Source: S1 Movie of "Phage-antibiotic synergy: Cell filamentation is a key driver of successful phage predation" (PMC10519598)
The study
The authors combine bacteriophages with sublethal doses of antibiotics that make some Escherichia coli cells grow into filaments, and follow the steps of phage infection in single cells of different lengths.

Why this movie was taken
It is the time-lapse for the reporter phage used to tell infected from uninfected cells. E. coli TD2158 PL4 cells were mixed with phage HK620 hkcEF::PrrnB-gfp at a multiplicity of infection of 1 (on average one phage per cell). The phage carries the gfp gene, and GFP (green) is expressed during phage replication inside a cell. Grey is phase contrast, in which bacteria look dark. Single panel with both short and long cells; the caption does not say whether an antibiotic was present. Recording began 10 min after phage addition and lasted 45 min, with one capture every 5 min. The file has more distinct frames than that interval implies, so some may be interpolated. No clock or scale bar is visible in the frames supplied.

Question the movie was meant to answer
How do GFP signal and cell appearance change over time in individual short and long cells after phage is added?

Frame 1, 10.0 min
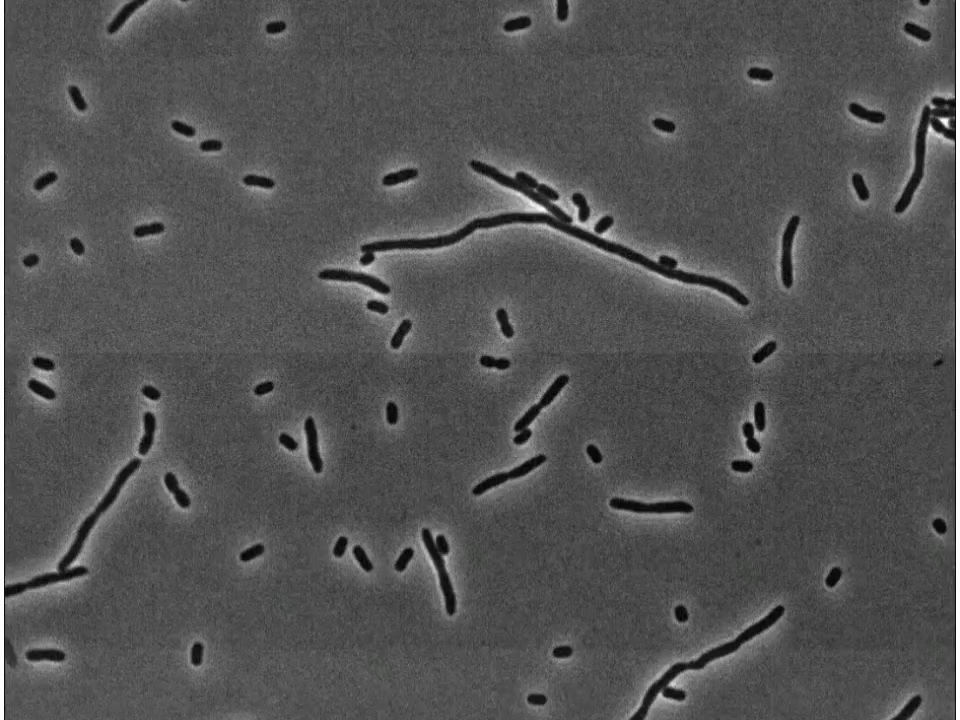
The system is a population of *E. coli* TD2158 PL4 meeting the reporter phage HK620 *hkcEF*::PrrnB-gfp. From other work, HK620 is a P22-like temperate phage whose tailspikes bind and cleave the host's O-antigen before the DNA enters (PMC6024685). The host's polymerase and ribosomes then express the phage genome, and in the lytic route new virions assemble until the envelope is broken open. GFP made from the phage-borne gene marks cells in which infection has become productive.

The experiment probes whether cell length alters this course. Filaments are cells that keep growing without completing division, so they offer more receptor surface and more biosynthetic machinery. At one phage per cell on average, random encounter should leave many short cells uninfected, while a long filament probably receives several phages.

At 10 min, no cell shows detectable GFP. Short rods, some constricted at midcell as if dividing, lie among filaments, the longest more than fifteen times a short rod's length. Nearly all are uniformly phase-dark with smooth outlines, so their dense cytoplasm is retained. The exception is a pale cell cut off by the edge of the field, with about half the usual density, which was probably already dead or emptied. Some dense cells are probably already infected, because GFP must be transcribed, translated and matured before it fluoresces; a dark cell now cannot be called uninfected.

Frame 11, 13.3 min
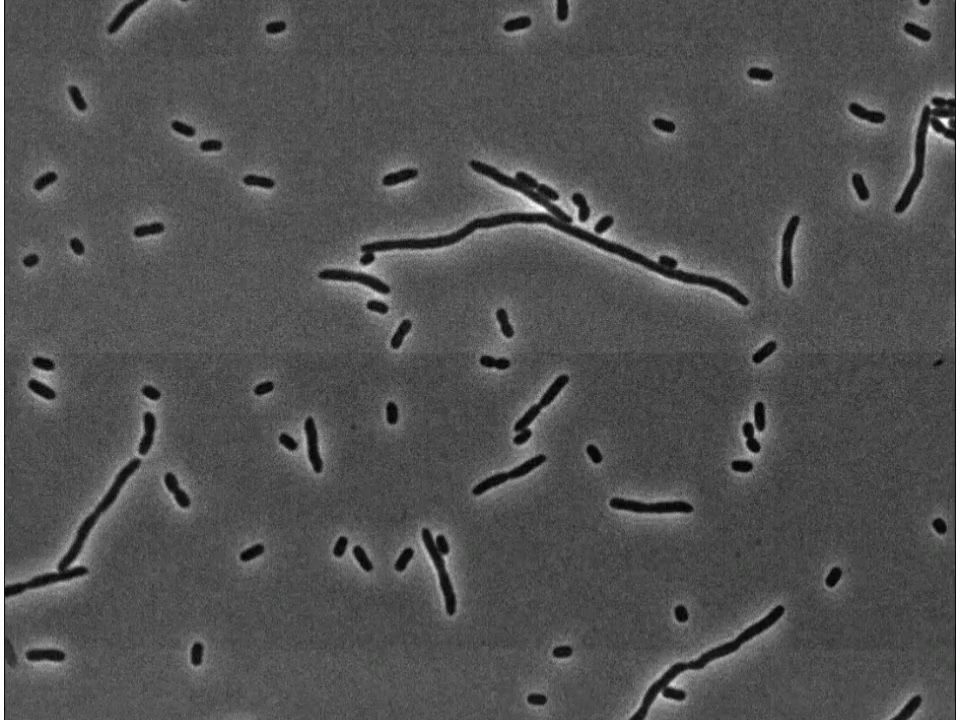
The infection shows no visible progress by 13.3 min: no short rod or filament has detectable GFP, and every cell keeps its outline and phase-dark cytoplasm, so none has lysed.

The cells also show no measurable growth. If they were doubling every 20 to 30 min, a typical rate for *E. coli* in rich medium, they would lengthen by roughly 8 to 12% in this time, and the longest filament would show it clearly. Its ends have not moved, and the midcell constrictions in the dividing rods have not deepened. With captures only every 5 min, this is probably the 10 min exposure still being shown, so the stillness is not evidence that growth has stopped or that infection is stalled.

Inside infected cells, phage DNA entry and early gene expression could be under way, but neither would alter phase contrast. The delay before GFP therefore remains unresolved.

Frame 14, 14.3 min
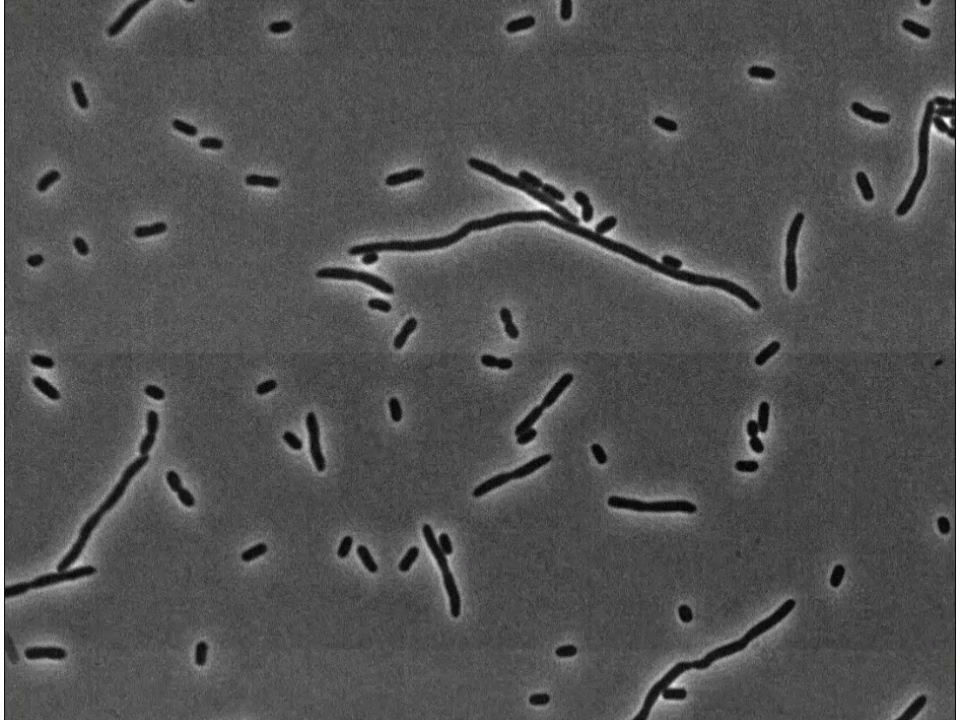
The cells are growing: filaments and many short rods are slightly longer, so wall synthesis and metabolism continue after phage addition. The longest filament has gained about 6% in length, with both ends moving outward, and short rods gain a similar fraction. This fits *E. coli*'s known insertion of new wall along the whole cylinder rather than at the poles. Shorter filaments nearby lengthen too, and the waists that two of them already had at 10 min have not clearly tightened, so elongation is ahead of any division here.

The change arrives in a single step, supporting the earlier view that the stillness was a held exposure. If the step spans one 5 min capture interval, doubling would take about an hour, slower than the rich-medium rate assumed earlier.

Still, no cell shows detectable GFP or lysis. Growth does not identify uninfected cells, because infected hosts can probably keep enlarging while phage genes are first expressed and GFP accumulates and matures.

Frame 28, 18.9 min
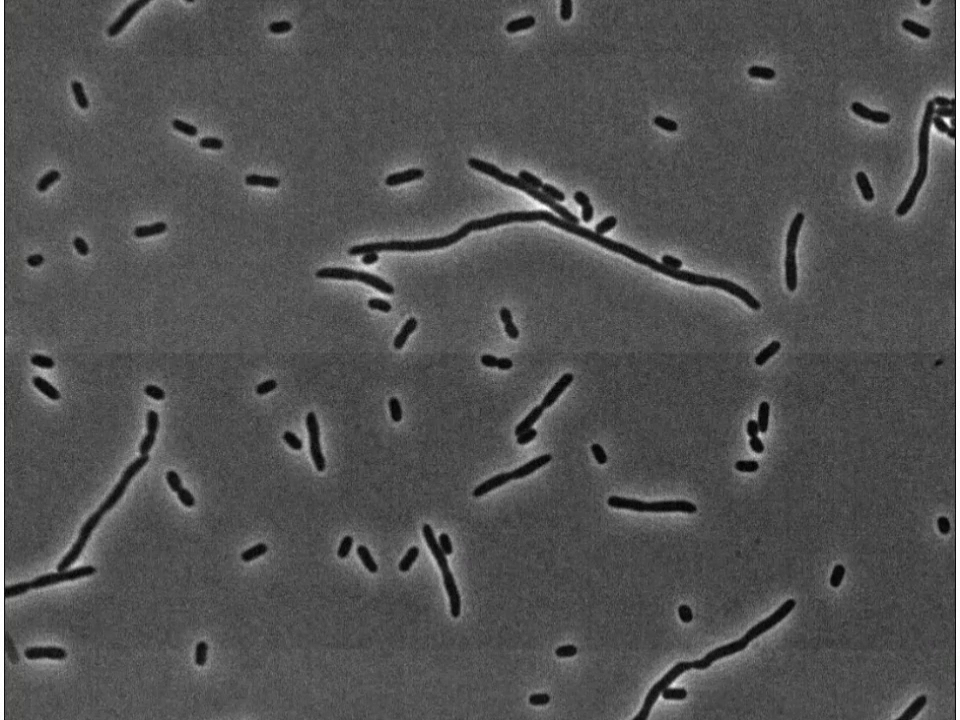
The population shows no new step between 14.3 and 18.9 min: no cell has detectable GFP, none has lost its phase-dark cytoplasm, and neither the longest filament nor the short rods have lengthened. The constrictions in the dividing rods and the waists of the shorter filaments are also unchanged. Cells that had just grown by about 6% are unlikely to have all stopped at once, so this is almost certainly one exposure held for nearly a full 5 min capture interval. That hold strengthens the earlier assumption that the growth step spanned about 5 min, and with it the estimated doubling time of about an hour.

For the infection, this adds no information beyond the second capture, taken about 15 min after phage addition: productive infection is still below GFP detection in short and long cells alike. Phage gene expression and GFP maturation may be proceeding in some of them unseen.

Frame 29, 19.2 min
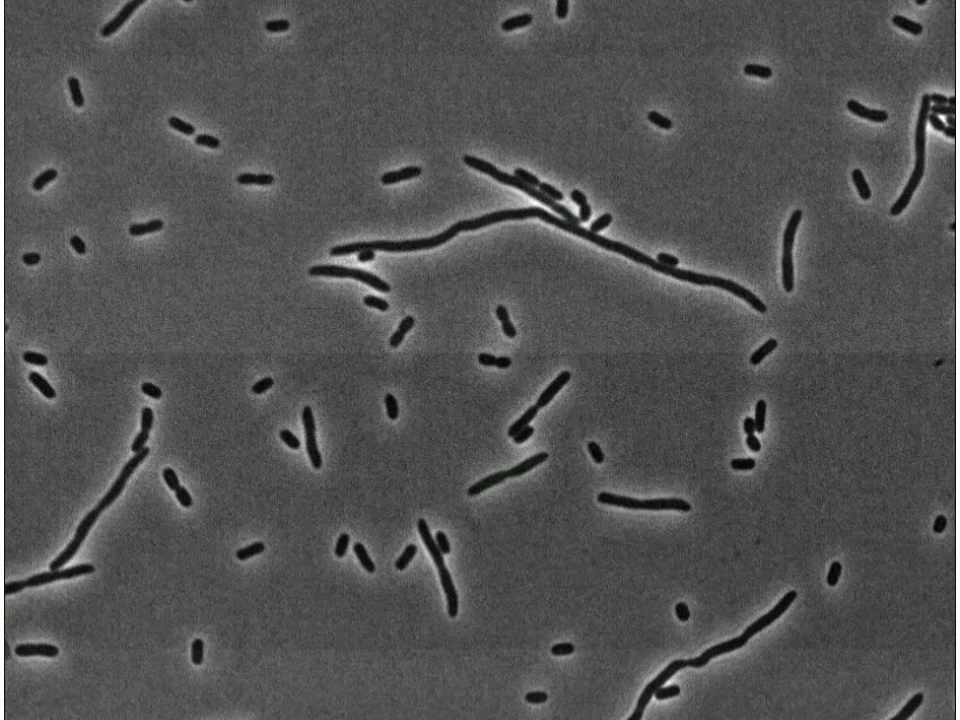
The cells continue to grow, and some advance toward division, about 20 min after phage addition if this is the third capture. The longest filament gains roughly another 6%, again with both ends moving outward, so its doubling time of about an hour is holding over two successive steps. The filament lying against a short rod lengthens similarly and its midcell waist tightens. Several short rods also show clearer waists. In *E. coli*, FtsZ-directed wall synthesis drives this constriction, so division is probably not fully blocked even in some elongated cells.

Productive infection is still not convincingly visible. One mid-length filament may carry a faint trace of GFP, but it is too weak to separate from background. No cell has lost its dense cytoplasm, so lysis has not begun. Infected cells could still be building up phage products and immature GFP; continued growth shows only that their metabolism has not yet collapsed.

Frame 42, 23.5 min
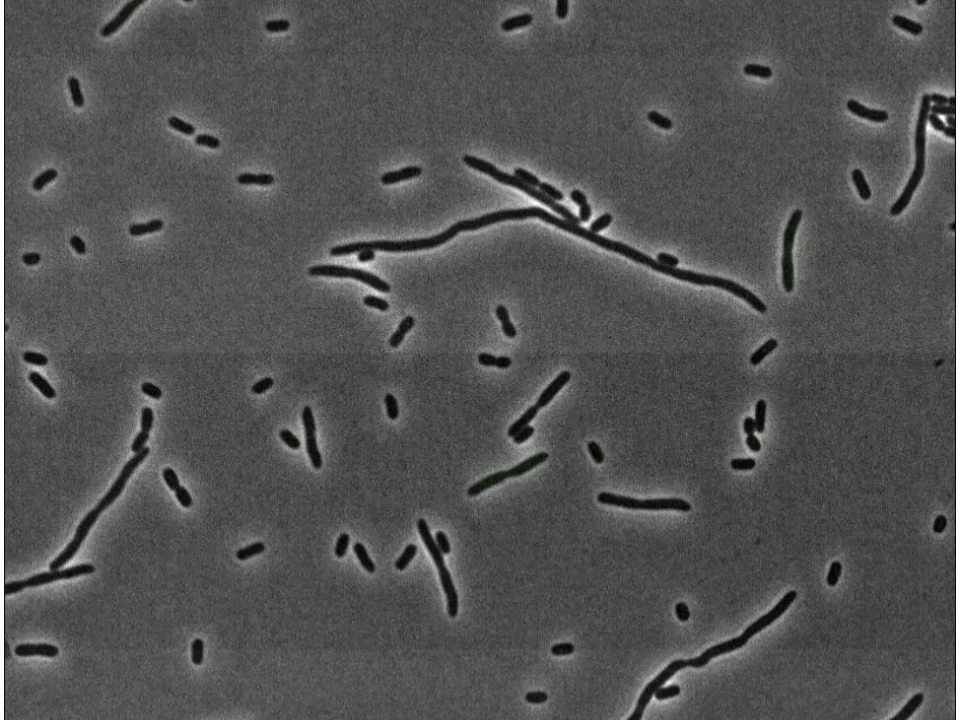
Productive infection is now detectable in at least one cell: the mid-length filament that earlier carried only a doubtful trace shows weak GFP along its whole length, so that trace was real. A second filament of similar length, beyond one end of the longest filament, is also just positive. Several other mid-length filaments and a few short rods, one of them near the lower edge, carry a still fainter trace, so being long is probably not required for early expression. In these cells the phage genome has evidently entered and is being expressed, and the diffuse signal fits soluble GFP spreading through one continuous cytoplasm.

Cell lengths and waists are unchanged, so this is almost certainly still the third capture, from about 20 min. The apparent brightening is therefore probably video encoding catching up, not a rate of GFP synthesis.

The positive cells keep dense, intact bodies, so GFP expression precedes any visible lysis. The longest filament remains dark despite its larger target surface, so length alone does not set when GFP appears; arrival time, phage number and GFP dilution in a larger volume could all contribute.

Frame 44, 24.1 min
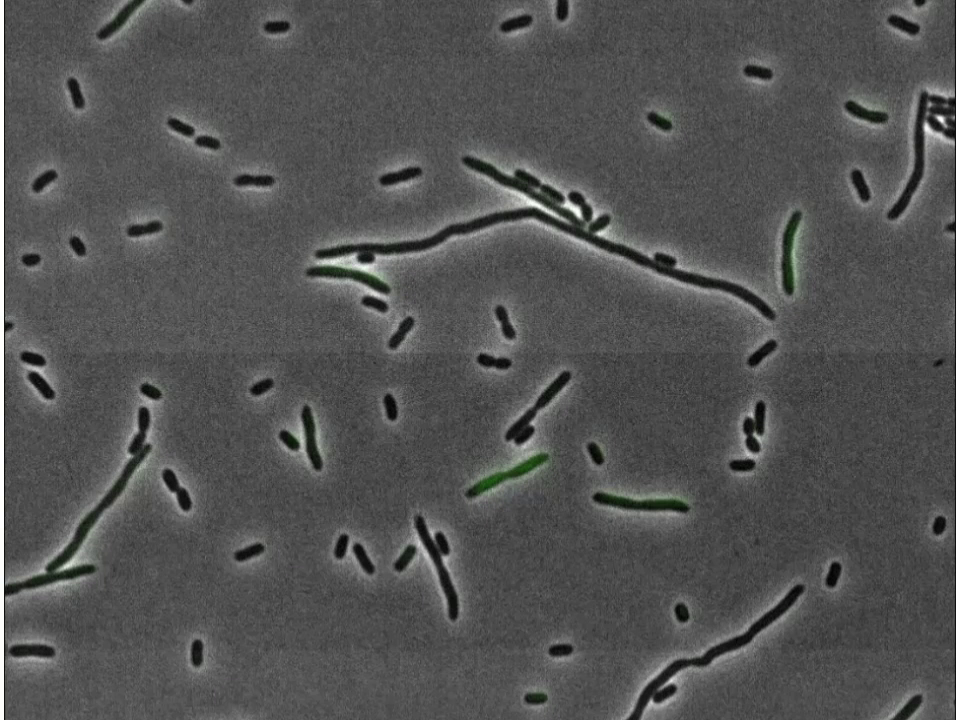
Productive infection now becomes visible in many cells, at what is probably the fourth capture, about 25 min after phage addition. The first positive filament is much brighter, the suspected second is confirmed, and most other mid-length filaments now carry GFP. Such a close onset fits phages that entered at similar times and are now replicating, giving more *gfp* copies for the strong *rrnB* promoter to transcribe. Cell-to-cell differences probably reflect arrival time and phage number.

A few short rods also turn positive, so elongation is not required, but most stay dark. This fits longer cells intercepting more phages, although their greater synthetic capacity could contribute. Signal biased to one end of some cells may only be channel misalignment.

The longest filament remains essentially dark, yet grows another 6%, so it is either uninfected or still below detection. Positive cells keep dense, intact bodies and some clearly lengthen: GFP expression has not stopped growth, and lysis is not yet visible.

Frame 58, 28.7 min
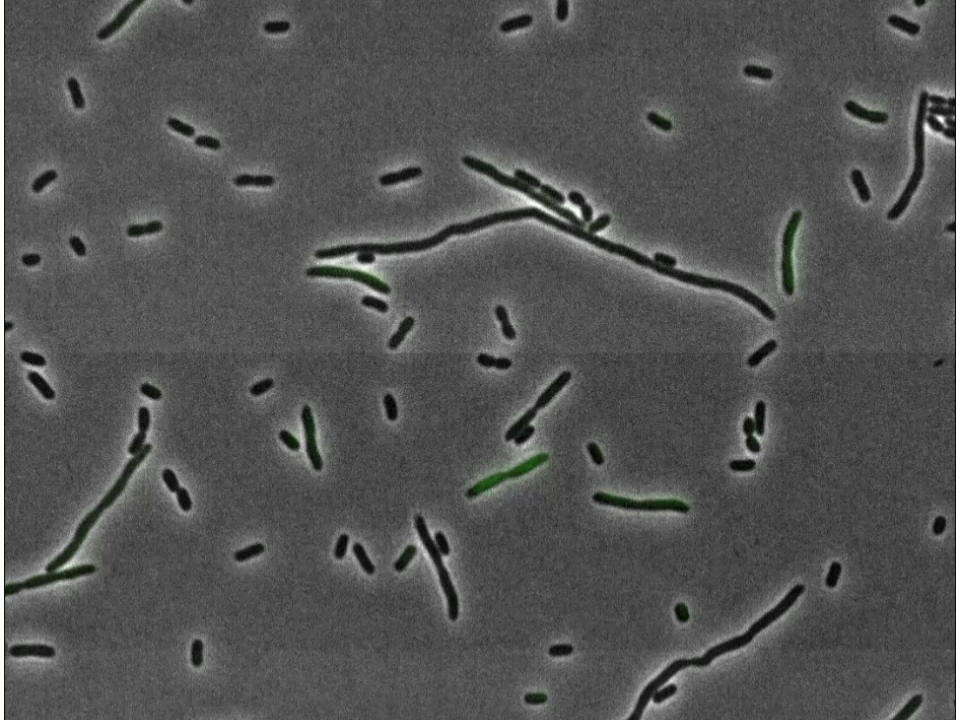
The population shows no new biological step between 24.1 and 28.7 min: cell lengths, waists and dense cytoplasm are all unchanged, so this is still the fourth capture, from about 25 min after phage addition. The slight gain in GFP in weak cells is probably video encoding settling, as it was during the previous hold, and not new synthesis.

The settled picture does refine who is productively infected. A few more short rods carry weak GFP, including a stubby one beside the long filament near the lower edge, so the previous note slightly undercounted short positives. The long filament on the left is also weakly positive along its length. Its dimness beside the bright mid-length filament probably reflects later or fewer phage entries, or GFP diluted in more cytoplasm.

The longest filament still lacks clear GFP, so size alone does not predict reporter onset. No cell has lysed, so even the brightest hosts keep their envelopes intact at this capture.

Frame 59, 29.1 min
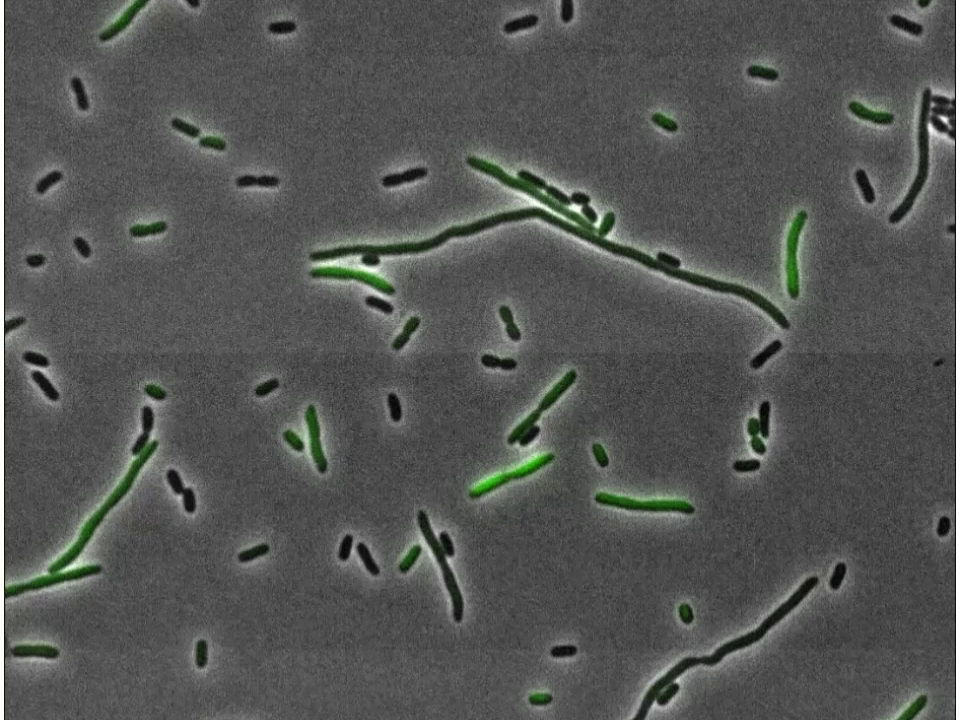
Productive infection spreads and intensifies at what is probably the fifth capture, about 30 min after phage addition. Already positive filaments brighten strongly, consistent with more *gfp* copies from replicating phage genomes and with GFP maturing. Many more short rods cross detection, though a substantial fraction remains dark, as expected if some received no phage or were infected late.

The longest filament now carries weak GFP along its whole length, well away from bright neighbours, so it was probably infected but below detection earlier. Its low brightness does not mean little GFP in total, since the protein spreads through a large volume.

The waisted filament turns positive in both halves, suggesting a still-shared cytoplasm. In one end-to-end pair of short rods, one is clearly brighter, as expected of separated compartments.

The longest filament gains another 5% or so, and a dark, constricted rod beside its neighbouring filament appears to have split, its daughters now sharply angled. Positive cells remain dense and intact: no lysis yet.

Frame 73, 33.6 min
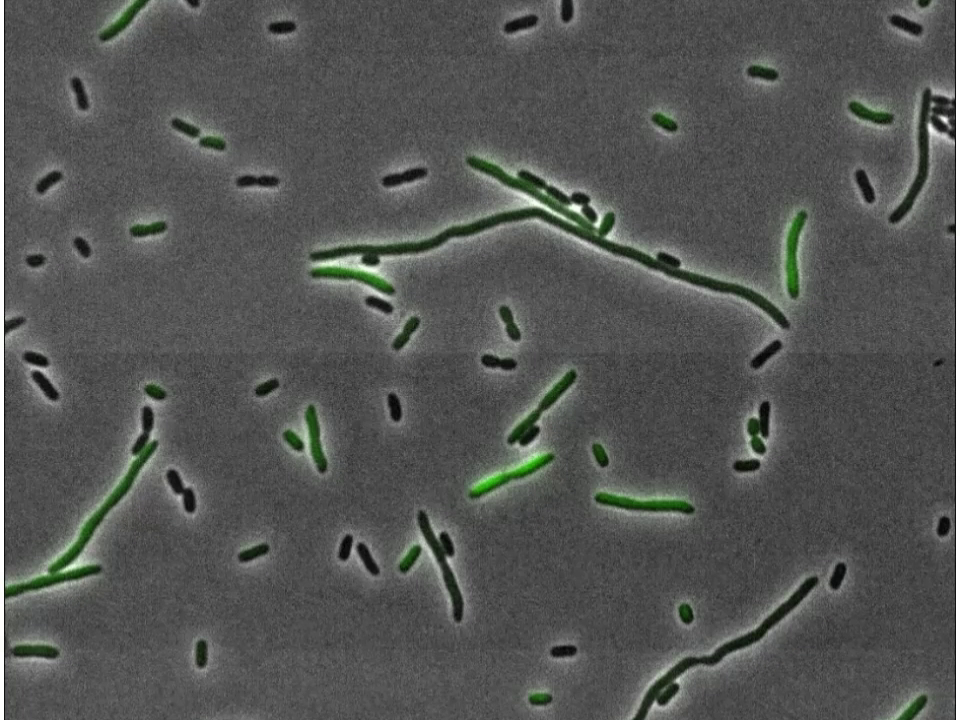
The infection shows no new step between 29.1 and 33.6 min: cell lengths, waists, GFP levels and dense cytoplasm are all unchanged. Cells that had just lengthened and brightened would not all pause together, so this is almost certainly still the fifth capture, from about 30 min after phage addition, and the absence of lysis applies only to that time.

The held picture does show how uneven productive infection is among cells of similar size. The brightest mid-length filament far outshines its neighbours, while the filament beside the tight cluster of dark rods and the long one reaching the lower edge are only faintly positive, at about half the longest filament's level. With these two, every filament in view carries some GFP, whereas many short rods have none, as expected if a longer surface rarely escapes adsorption. Phage arrival time, the number of genomes entering and dilution in cell volume probably all contribute to the differences in brightness. The brightest filament is waisted and somewhat brighter in one half; a closing septum could be slowing GFP exchange, but thickness or channel misalignment could give the same appearance.

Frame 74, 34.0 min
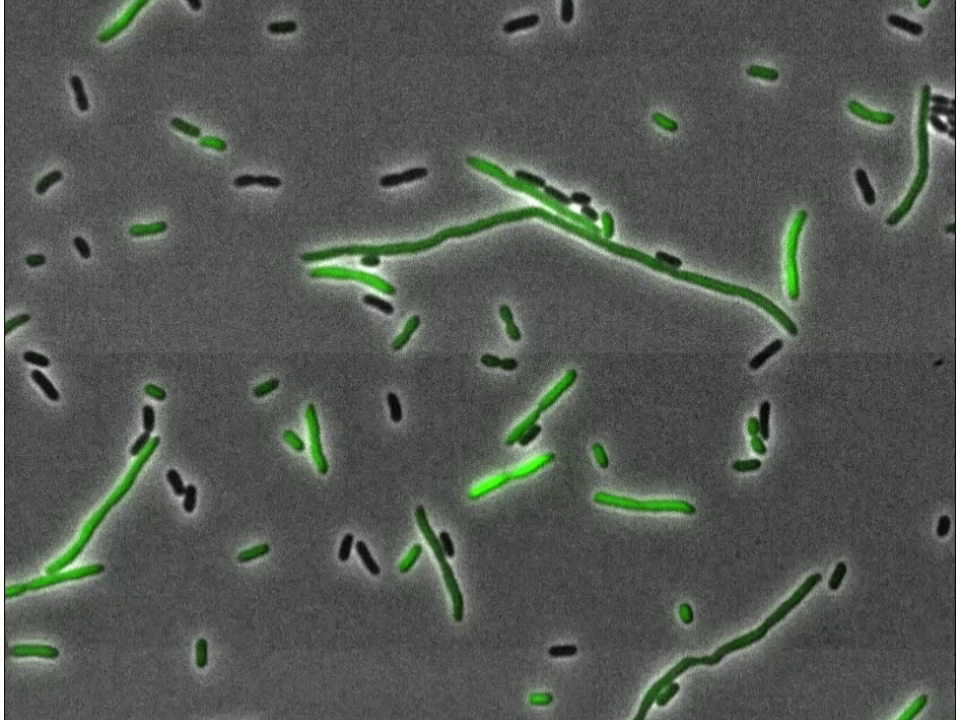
Productive infection deepens at what is probably the sixth capture, about 35 min after phage addition. GFP rises in nearly every positive cell, consistent with continued phage gene expression, more *gfp* copies and maturing protein. The filament beside the tight cluster and the one reaching the lower edge, only faintly positive before, now glow clearly, each about four times brighter. A few more short rods turn positive, yet many stay dark.

Growth now differs between infected and dark cells. GFP-positive cells gain a median of about 3% in this step, against about 6% in dark rods of the same field; the longest filament gains about 4%, and the two brightest mid-length filaments barely elongate. Advanced infection is probably diverting their resources from wall growth. One dark end-to-end pair bends more sharply, as separating daughters do.

The brightest filament's halves are now similarly bright, which weakens the septum-barrier idea, although display saturation could hide a difference. No host has lysed.

